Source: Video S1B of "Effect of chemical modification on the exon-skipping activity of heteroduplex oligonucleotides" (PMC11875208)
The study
The authors pair LNA-based splice-switching oligonucleotides (SSOs), designed to make cells skip an exon of the DMD gene, with complementary strands of different chemistry, linkage and length, and test how strand design affects exon skipping and behaviour inside cells.

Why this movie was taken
It is one of a set comparing complementary strands, plus single-stranded SSO and mock controls. Here (if S1B) the strand is R2, a 15-mer of unmodified RNA without phosphorothioate linkages. Living HEK293 cells were transfected with 10 nM duplex using Lipofectamine RNAiMAX. Single merged view: phase contrast (grey), 6-FAM on the SSO (green), Alexa 647 on the complementary strand (red); yellow means both are present together. The Hoechst nuclear stain is not listed as part of the merge. Widefield microscope, 20x, one image every 30 min from immediately after transfection until 24 h. Scale bar 100 µm.

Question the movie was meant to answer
Where are the SSO and its complementary strand in the cells, and does the location or intensity of either change over 24 h?

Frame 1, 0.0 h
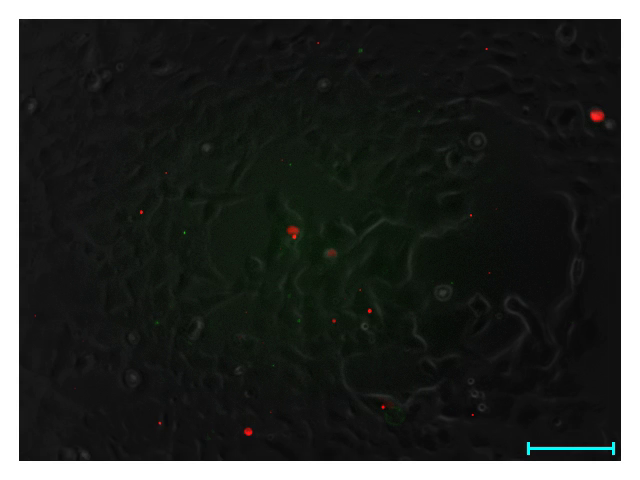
HEK293 cells, an adherent human line, are being handed a two-strand drug: an LNA-based SSO carrying 6-FAM, paired with an unmodified 15-mer RNA carrying Alexa 647. Cationic lipid packs the duplex into particles that, in other work, stick to the cell surface and enter by endocytosis. Most cargo stays in endosomes and lysosomes; a fraction escapes, and the SSO must reach the nucleus to mask a splicing signal on DMD pre-mRNA. The RNA strand lacks nuclease-resistant linkages, so it is probably the more fragile partner. The movie asks whether the strands travel together, separate, or fade.

At the start, delivery into the cells has barely begun. The cells form a flattened, uneven sheet with open gaps, and almost none shows either label above background. Alexa 647 sits in scattered puncta and a few bodies roughly 10–15 µm across, close to the size of a rounded cell; these may be dead cells or debris that bound the strand, or large lipid aggregates. The 6-FAM puncta are fewer, fainter and mostly separate, with no clear overlap to mark intact duplex. The diffuse central 6-FAM haze ignores cell borders, so it is probably medium or uneven background rather than uptake. No nuclear SSO is evident.

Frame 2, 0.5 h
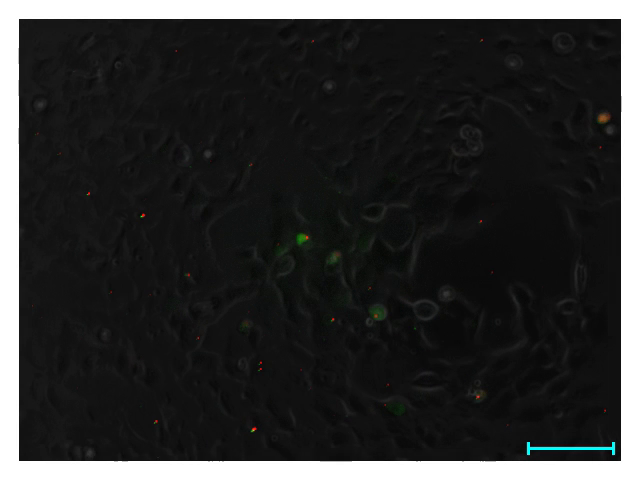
Duplex is arriving on the cell sheet, and the first cells may already be freeing it. Near the centre, the Alexa 647 body that carried little 6-FAM at 0 h is replaced, at what is probably the same site, by a bright, smooth 6-FAM body with only a punctum keeping Alexa 647; its neighbour gains 6-FAM and turns mixed. Loss of the RNA label beside surviving SSO would produce this, and would make those bodies cells rather than debris, though with two frames a change of object cannot be excluded.

Many puncta now pair an Alexa 647 spot with a 6-FAM spot, displaced about 2–3 µm in the same direction nearly everywhere; that shared offset points to channel misalignment rather than strands parting. Another large Alexa 647 body has become a compact double-labelled spot, so that one was probably a particle out of focus.

A rounded cell near the gap also holds diffuse 6-FAM with a small Alexa 647 focus. The mock-treated well shows no such signal, so autofluorescence is unlikely, but leakage into a dying cell remains possible. Most spread cells still lack diffuse label.

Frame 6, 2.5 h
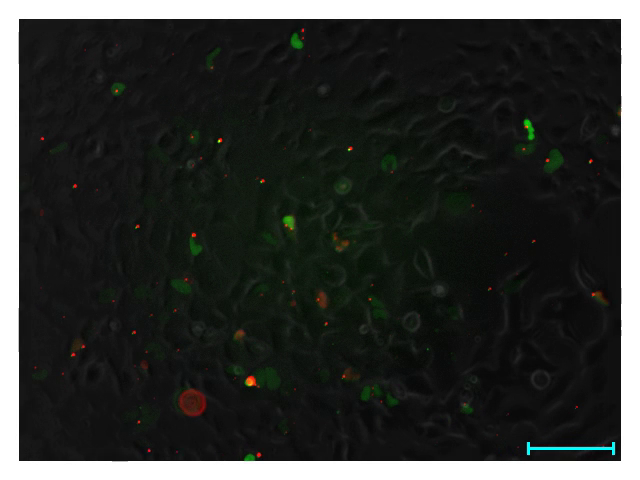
More cells have freed the SSO from its carriers, and it is probably collecting in nuclei. Many more cells, including flattened ones, now hold smooth 6-FAM in oval or kidney-shaped, nucleus-sized bodies, often beside an Alexa 647 punctum. Part of the newest rise is imaging, since a central haze lifts faint nuclei into view and companion wells show the same haze at this time. Without Hoechst the nuclear assignment rests on shape, but entrapped cargo would look punctate.

The two strands then part quickly in some cells. Two bodies carrying both labels at 1.0 h show almost only 6-FAM by 1.5–2.0 h, so duplex probably escapes together before the RNA is degraded and its dye disperses; strand separation and export would look the same. Newly double-labelled bodies at 2.5 h may be recent releases, though one has stayed mixed since 1.0 h, so timing varies. The remaining Alexa 647 puncta may be undelivered or only partly emptied particles.

The bright 6-FAM cell seen at 0.5 h keeps its label in a smooth oval body, which fits SSO held in a nucleus.

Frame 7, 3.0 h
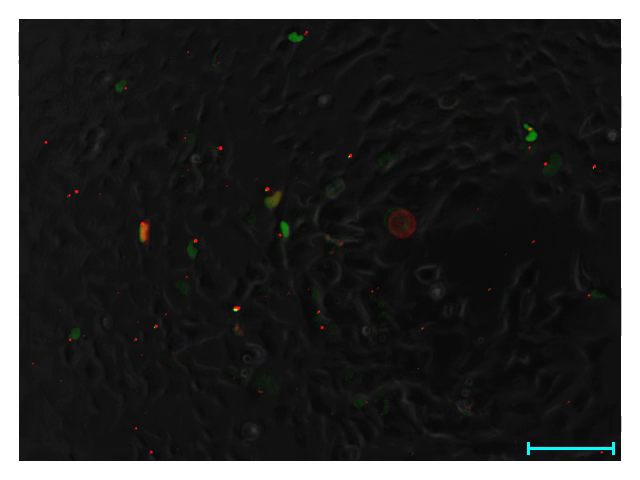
Particles are still releasing duplex, and the cells then appear to lose the RNA strand while keeping the SSO. Two puncta that stood without a filled nucleus beside them at 2.5 h now adjoin bright, smooth, nucleus-sized bodies carrying both labels, so duplex probably escaped and entered those nuclei within 30 min. The puncta persist, so a remaining Alexa 647 punctum may be a partly emptied particle rather than an undelivered one; in other cells, damaged endosomes release only a small part of their RNA (PMC12217163).

Two mixed bodies, near opposite edges of the field, have become almost purely 6-FAM with their puncta still alongside. That repeats the earlier order, mixed first and SSO alone later, and fits RNase attack on the unmodified RNA, though strand separation and export remain possible.

Several 6-FAM-only nuclei dim, but the background darkens with them and filled cells in the companion wells dim at the same time, so this is an imaging change rather than SSO loss.

The large Alexa 647 disc, now elsewhere and with a defocused outline, is probably floating material.

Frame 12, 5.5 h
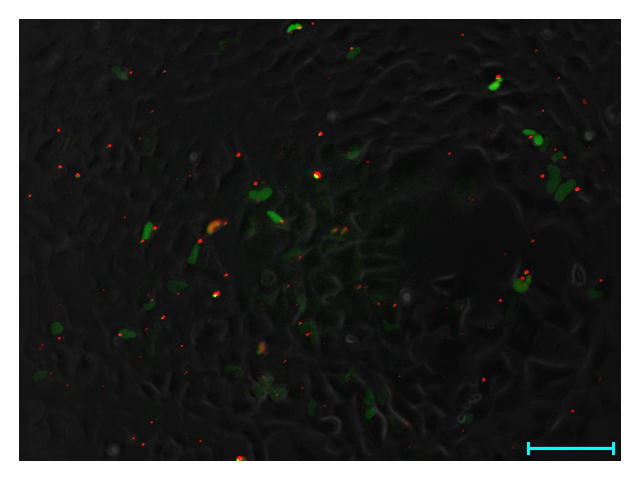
The cells keep releasing duplex one at a time, and each then loses the RNA strand quickly while its nucleus keeps the SSO. Of the two strongly mixed nucleus-sized bodies at 3.0 h, one is nearly pure 6-FAM by 3.5 h and the other by 4.0 h. The same sequence then runs in other cells: mixed bodies appear at 3.5, 4.5 and 5.0 h, each mostly 6-FAM within 30–60 min. The newest, at 5.5 h, is still mixed.

Puncta keep strong Alexa 647 throughout, including a double-labelled one without an obvious filled nucleus, and filled bodies in at least two wells carrying other complementary strands also keep it. General photobleaching is therefore unlikely, and the loss depends on this strand. Packaging probably shields the RNA, and release exposes it to nucleases. An LNA–RNA duplex normally binds tightly, which favours degradation over spontaneous separation, though neither is shown directly.

More nuclei now hold 6-FAM, and several stay filled for two hours. Two irregular, patchy bodies remain mixed throughout; their cargo may be trapped, or the cells dying.

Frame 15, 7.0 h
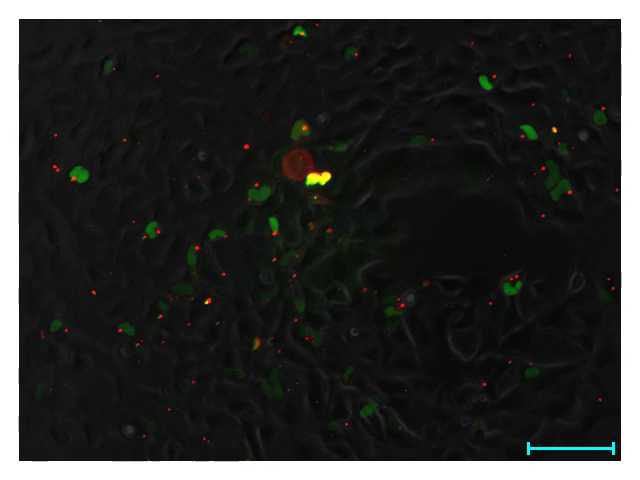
The cells are still releasing duplex one by one, and most strip the RNA strand from their nuclei at the fast end of the earlier range. The body still mixed at 5.5 h is nearly pure 6-FAM by 6.0 h. Two nuclei that fill with both labels at 6.0 h, near opposite edges, are mostly 6-FAM by 6.5 h, and at least two that fill at 6.5 h follow by 7.0 h. Most of the loss therefore fits within one frame, while SSO persists in most filled nuclei.

One cell appears overwhelmed. The double-labelled particle that lacked a filled nucleus becomes an intense cell-sized body at 6.0 h, then breaks into compact lobes by 7.0 h. A massive release followed by apoptotic blebbing is likely, though particle clumping could look similar. It keeps both labels, perhaps because nucleases are saturated or failing, but its saturated signal could hide partial RNA loss. The Alexa 647 disc now beside it resembles the earlier floating material, although a swollen bleb is possible.

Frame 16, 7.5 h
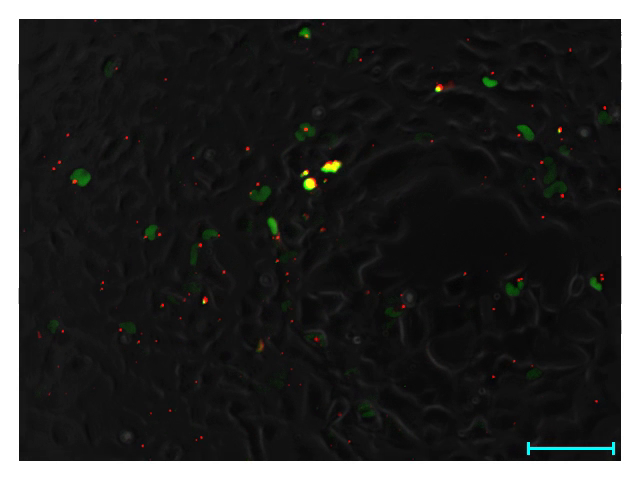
One cell near the field edge shows how briefly the two strands stay together. Its puncta had no clearly filled nucleus beside them at 7.0 h, but now adjoin a bright, nucleus-sized body that is already almost pure 6-FAM. Release and loss of the RNA label therefore probably both fit within 30 min, unless SSO entered without its partner. The mixed nucleus above the overloaded site has also lost its diffuse Alexa 647, while the punctum over it keeps the label, again fitting RNA decay after release from a protective particle.

At the overloaded site, the lobed body has split. One lobe stays in place as a round, double-labelled piece about 12 µm across, with a few smaller globules beside it, while the rest has moved away still lobed. A dying cell breaking into fragments would do this, and so would a loosening carrier clump. The Alexa 647 disc has gone, as floating material would.

Several faint nuclei dim while bright ones hold, but the background darkens too and the brightest signals are clipped, so this does not show that cells differ in SSO retention.

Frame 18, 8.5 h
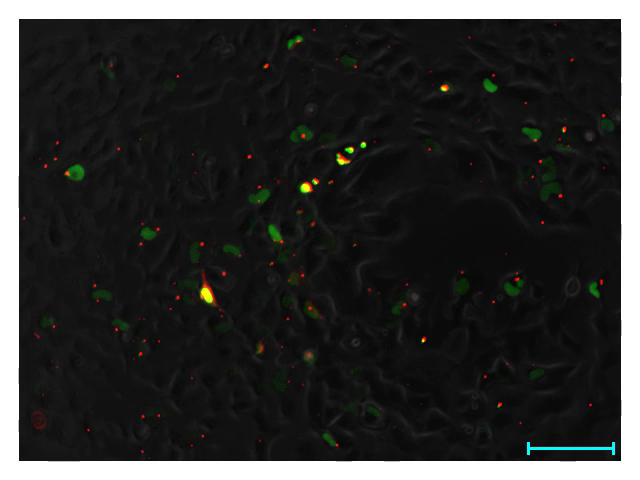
One cell has just released a very large load and shows where the two strands go. Its double-labelled particle at 7.5 h gives way by 8.0 h to a saturated nucleus holding both labels, inside a spindle-shaped cytoplasm filled mainly with Alexa 647. The SSO therefore concentrates in the nucleus, while RNA, its fragments or freed dye spreads through the cell; cytoplasmic 6-FAM could simply be below the display range. The nucleus still looks mixed at 8.5 h, fitting nucleases that are overwhelmed, although saturation could hide partial loss.

Smaller loads clear faster. At least three nucleus-sized bodies that appear mixed at 8.0 h are almost pure 6-FAM by 8.5 h, while two fainter mixed bodies newly fill, so release continues.

The lobed piece at the overloaded site breaks further into separate round globules, some now rich in 6-FAM. That continued break-up fits apoptotic fragmentation, though carrier coming apart remains possible.

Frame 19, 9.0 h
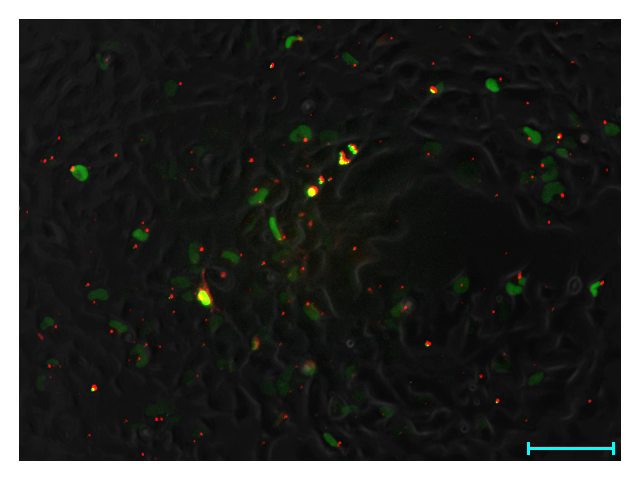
The heavily loaded cell is now clearing its RNA strand, only more slowly than its neighbours. Its nucleus, evenly mixed at 8.5 h, shifts toward 6-FAM, and the Alexa 647 in its cytoplasm thins while its processes stay outlined. Nucleases therefore probably still work here but take longer over a larger load; export of freed dye could contribute, and saturation still hides the true rate. Of the two fainter nuclei nearby that filled at 8.5 h, one becomes mostly 6-FAM over the same half hour and the other is still mixed.

Release continues: a cell at lower left that showed only puncta at 8.5 h now holds a nucleus-sized 6-FAM body with little diffuse Alexa 647, so its RNA was probably lost within one frame. The two small patchy bodies stay mixed, again suggesting trapped cargo or dying cells.

At the lobed site, the outlying globule is no longer separate and seems to have rejoined its neighbour. Such regrouping fits sticky carrier clumps, but apoptotic fragments could also drift together, so the identity remains open.

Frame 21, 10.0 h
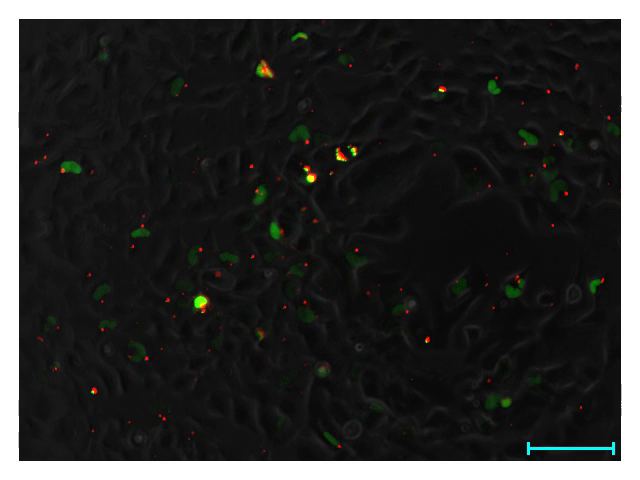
The heavily loaded cell has now lost much of its nuclear RNA label about two hours after release. Alexa 647 over the nucleus is less than half its 8.0 h level, and most of what remains lies along one edge, where an Alexa 647 punctum seen nearby at 9.5 h now touches the nucleus. Slowed, not failed, RNA decay under a large load would explain this, with dye export still possible and some of the residue perhaps belonging to packaged cargo.

Smaller releases clear faster. Near the lower right, a double-labelled punctum gives way by 9.5 h to two adjoining nucleus-sized bodies, one clearly mixed; both are mostly 6-FAM by 10.0 h. They may be one binucleate cell or two neighbours sharing a load. A faint cell beside the gap also goes from mixed to 6-FAM.

Another double-labelled punctum near the top opens into a cell-sized, Alexa 647-rich body by 9.5 h, then gains 6-FAM unevenly by 10.0 h. SSO may be gathering in its nucleus while RNA remains in the cytoplasm, but its angular, patchy form could also mean injury. Several dim nuclei fade as the haze recedes, here and in companion wells, so that fading is probably imaging.

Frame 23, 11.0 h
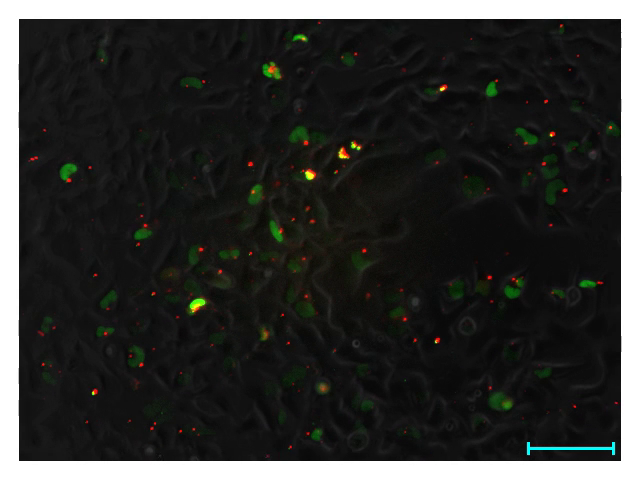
The cells keep releasing small loads, and one again strips its RNA within a single frame. Beside the gap, a body holding both labels appears at 10.5 h and is a dim, nearly pure 6-FAM nucleus by 11.0 h. Fainter mixed bodies at 11.0 h, one by the gap and others left of centre, are probably fresh releases.

More dim nuclei are now visible and several faded ones have brightened. The background haze rises with them, and companion wells brighten at the same time, so most of this is an imaging change that brings faint SSO back into view; the SSO had not left.

The heavily loaded nucleus stays SSO-rich but turns from round to crescent-shaped, with residual double label along its concave side. Retained perinuclear cargo may be indenting it. The angular body near the top resolves into 6-FAM-rich lobes around an Alexa 647 core, fitting SSO filling a lobed or fragmenting nucleus around remaining carrier. At the overloaded site, a small globule comes against its larger neighbour, which could be merging or overlap.

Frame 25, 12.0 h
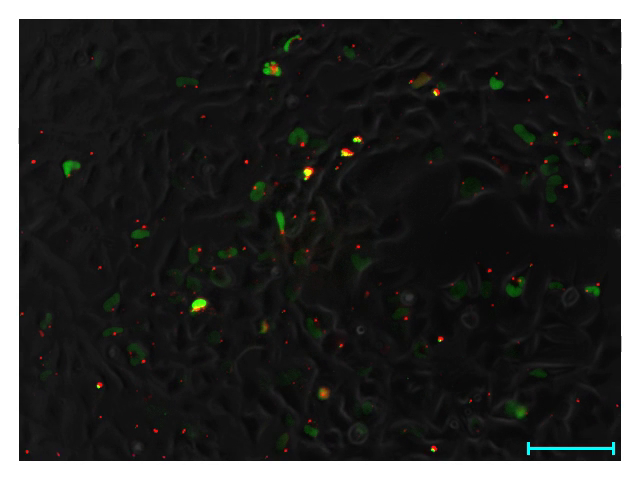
The cells are still releasing and clearing small loads about 12 h after transfection. The two faint mixed bodies by the gap and left of centre become dim, mostly 6-FAM nuclei by 11.5 h. Another, faintly mixed right of centre at 11.5 h, follows by 12.0 h, again fitting quick RNA decay after escape. Near the top right, an Alexa 647 punctum becomes visible at 11.5 h and adjoins a new mixed, nucleus-sized body by 12.0 h, probably a fresh release.

The heavily loaded nucleus rounds back from a crescent to an oval, while double label persists along one edge. If retained cargo was indenting it, that was temporary. Near the top, a bright SSO-filled nucleus stretches into a thin arc, perhaps squeezed as its cell moves, while keeping its 6-FAM.

The lobed 6-FAM-rich body stays intact around its Alexa 647 core, so no further breakup is evident. At the overloaded site, a small globule sticks out again from the other side of its larger neighbour, so the two had probably overlapped rather than fused. Background haze recedes and several nuclei dim with it, as expected of an imaging change.

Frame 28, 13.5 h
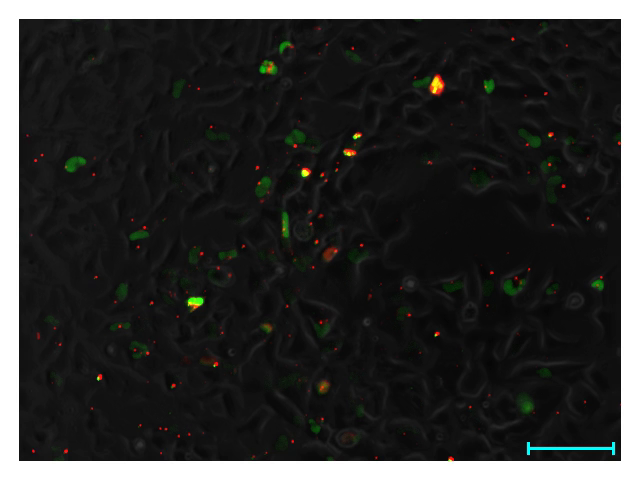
The cells are still releasing duplex more than 13 h after transfection, in very different doses. Near the top right, the mixed nucleus from 12.0 h is 6-FAM-only by 12.5 h. A double-labelled particle beside it stays compact until 13.0 h, then gives way by 13.5 h to a saturated, cell-sized body with a double-labelled core and an Alexa 647-rich rim. That resembles the large release at 8.0 h, with SSO perhaps gathering in the nucleus, but its patchy core could also mean injury or carrier breaking up.

Smaller loads clear sooner: a two-lobed, Alexa 647-rich body at upper left at 13.0 h is a dim 6-FAM one by 13.5 h. Alexa 647-rich bodies near the centre and at lower left, each touching a punctum, are probably fresh releases.

The nucleus heavily loaded at 8.0 h remains bright with SSO, though notched again beside its residual label, so its shape is still changing. SSO therefore persists for hours after most of its partner's label has gone.

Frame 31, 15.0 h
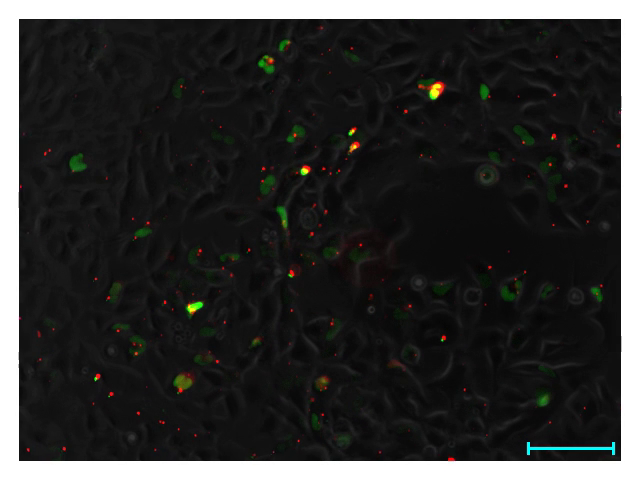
The cells are still taking up new releases at 15 h, and small loads keep losing their RNA label faster than large ones. The Alexa 647-rich body near the centre is visibly mixed at 14.0 h and mostly 6-FAM by 15.0 h. At the gap's upper right edge, a mixed nucleus seen at 14.5 h is 6-FAM-only half an hour later. At lower left, a punctum gives way to a large mixed body at 15.0 h, probably a fresh release.

The massive release near the top right stays saturated with both labels. Its 6-FAM-rich lower edge matches the channel offset and does not show strands separating, but an Alexa 647-filled process now extends from it, so RNA, fragments or freed dye probably reach the cytoplasm; injury remains possible.

A dimly labelled cell at the gap rounds up by 14.0 h and stays round, which could be mitosis or detachment. The faint Alexa 647 haze near the centre is broader than most cells, so it is likelier defocused floating carrier than released RNA.

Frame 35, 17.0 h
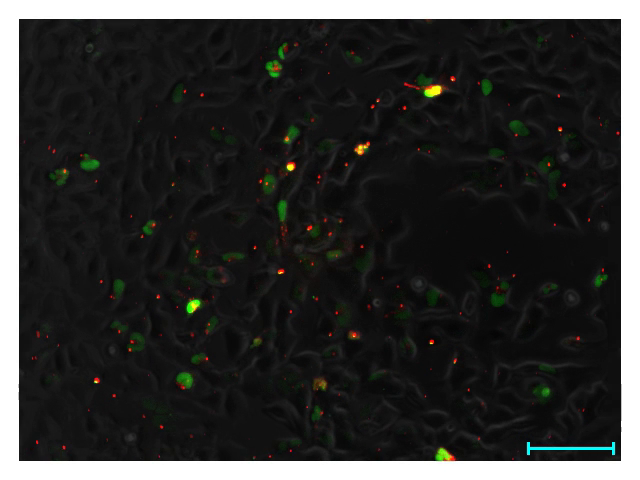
The cells are still stripping the RNA strand while their nuclei keep the SSO, and the heaviest load remains the slowest to clear. The large mixed nucleus at lower left is mostly 6-FAM by 15.5 h and stays SSO-filled. Beside an SSO-filled nucleus at far left, a mixed body appears at 16.5 h and is mainly 6-FAM half an hour later. At the lower edge, an Alexa 647-rich body becomes SSO-rich by 16.0 h.

The massive release near the top right keeps a saturated double-labelled core, but its Alexa 647-rich rim shrinks and an Alexa 647-filled process lengthens. RNA, fragments or freed dye therefore probably occupy cytoplasm, favouring a living cell over injury.

At the overloaded site, two of the double-labelled pieces gather into one cluster of mixed globules, fitting retained carrier or fragments of a dying cell. The patchy bodies elsewhere stay separate. The round cell by the gap loses its round outline by 16.0 h, probably re-spreading; temporary rounding, perhaps mitotic, now seems likelier than detachment, though no daughters are clear.

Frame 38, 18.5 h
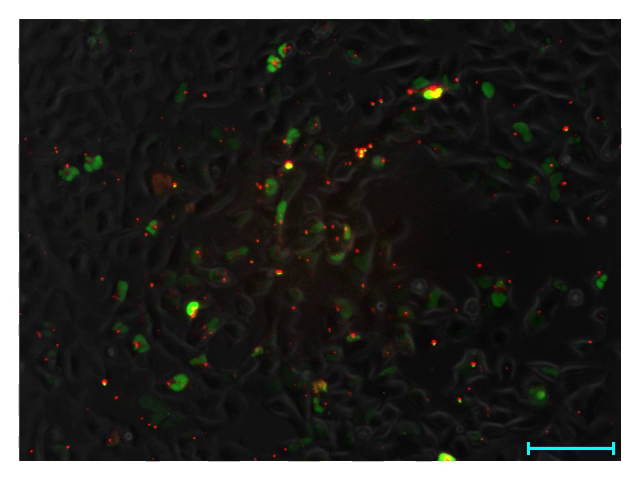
The cells are still releasing duplex at 18.5 h, and small loads still shed their RNA label within about 30 min. In the central cluster, a strongly Alexa 647-rich body fills at 18.0 h and is mostly 6-FAM by 18.5 h, again fitting rapid RNA decay beside surviving SSO. Farther down, an Alexa 647-rich body around a punctum leaves mainly 6-FAM by 18.0 h. At upper left, a faint mixed body newly adjoins a double-labelled punctum, probably a fresh release.

The massive release near the top right separates into bright lobes, one richer in 6-FAM, with Alexa 647 concentrated along one side. The strands still appear to be parting slowly, but a nucleus breaking into lobes would also fit, reviving injury.

By the gap, where a dimly SSO-labelled cell had rounded up and flattened, at least two faint 6-FAM nuclei now lie side by side in place of one. That fits completed mitosis with SSO shared between daughters, though a neighbour could have moved in. The nucleus loaded at 8.0 h curves again around residual label, and one at far left becomes lobed beside puncta, consistent with perinuclear cargo pressing on nuclei. The broad central haze says little about release.

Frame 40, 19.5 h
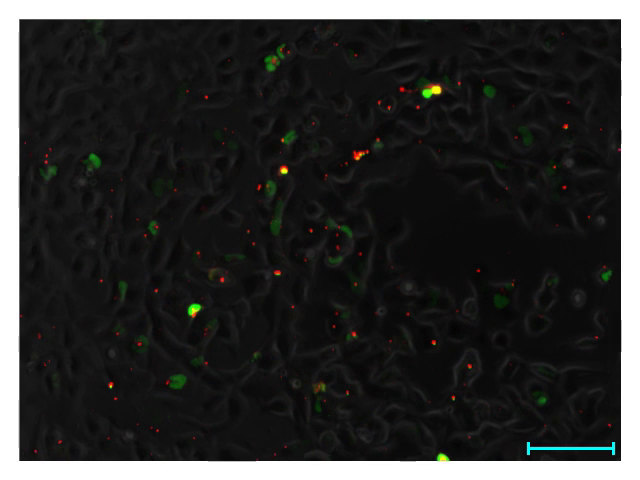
The cells are still releasing duplex at 19.5 h, and the RNA label still disappears first. At upper left, the faint Alexa 647-rich body is mixed by 19.0 h and a dim 6-FAM-only nucleus half an hour later. At the gap's left edge, an Alexa 647-rich body fills around a punctum at 19.0 h and is also faintly 6-FAM-only by 19.5 h. Left of centre, a nucleus already holding SSO turns mixed beside its puncta, probably a second release into the same cell.

The massive release near the top right has resolved into two compact, rounded lobes, one nearly pure 6-FAM and one double-labelled. RNA clearance may be uneven between them; their shape fits nuclear fragmentation, strengthening the injury reading, though retained carrier is possible.

Many SSO-filled nuclei dim together as the central haze vanishes, and filled cells in the companion wells dim at the same time, so this is an imaging change and not SSO loss. The nucleus loaded at 8.0 h stays bright, showing lasting SSO retention.

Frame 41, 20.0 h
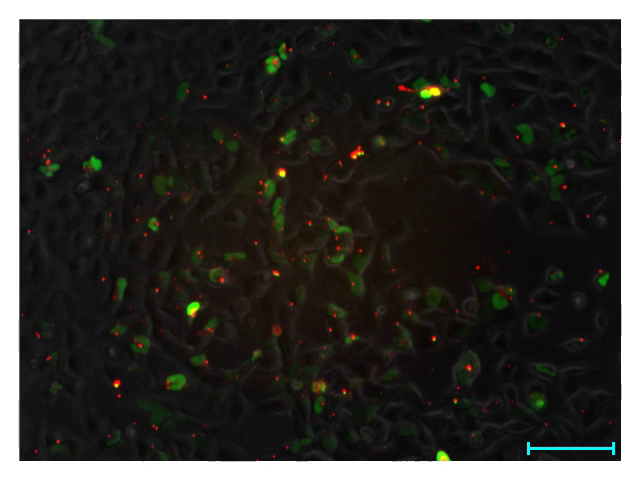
The SSO is still held in many more nuclei than were visible half an hour ago. Dozens of dim, nucleus-sized 6-FAM bodies brighten or reappear together, several in the same places and shapes as before. Central haze returns with them, and companion wells brighten at the same time, so an imaging change explains most of this rather than a burst of uptake.

RNA loss is under way in one cell: the nucleus left of centre that turned mixed at 19.5 h has shifted toward 6-FAM beside its punctum, although its outer rim is still mixed. A second dose therefore seems to be stripped on much the same scale as a first. Near the top, an Alexa 647 punctum that lay beside a faint 6-FAM cell now lies over it; that overlap, rather than a fresh release, may give the mixed look. A small, round Alexa 647-rich body below centre could be a release or a floating particle.

The massive release keeps one SSO-rich and one double-labelled lobe, now pressed together, so injury and retained carrier both remain possible.

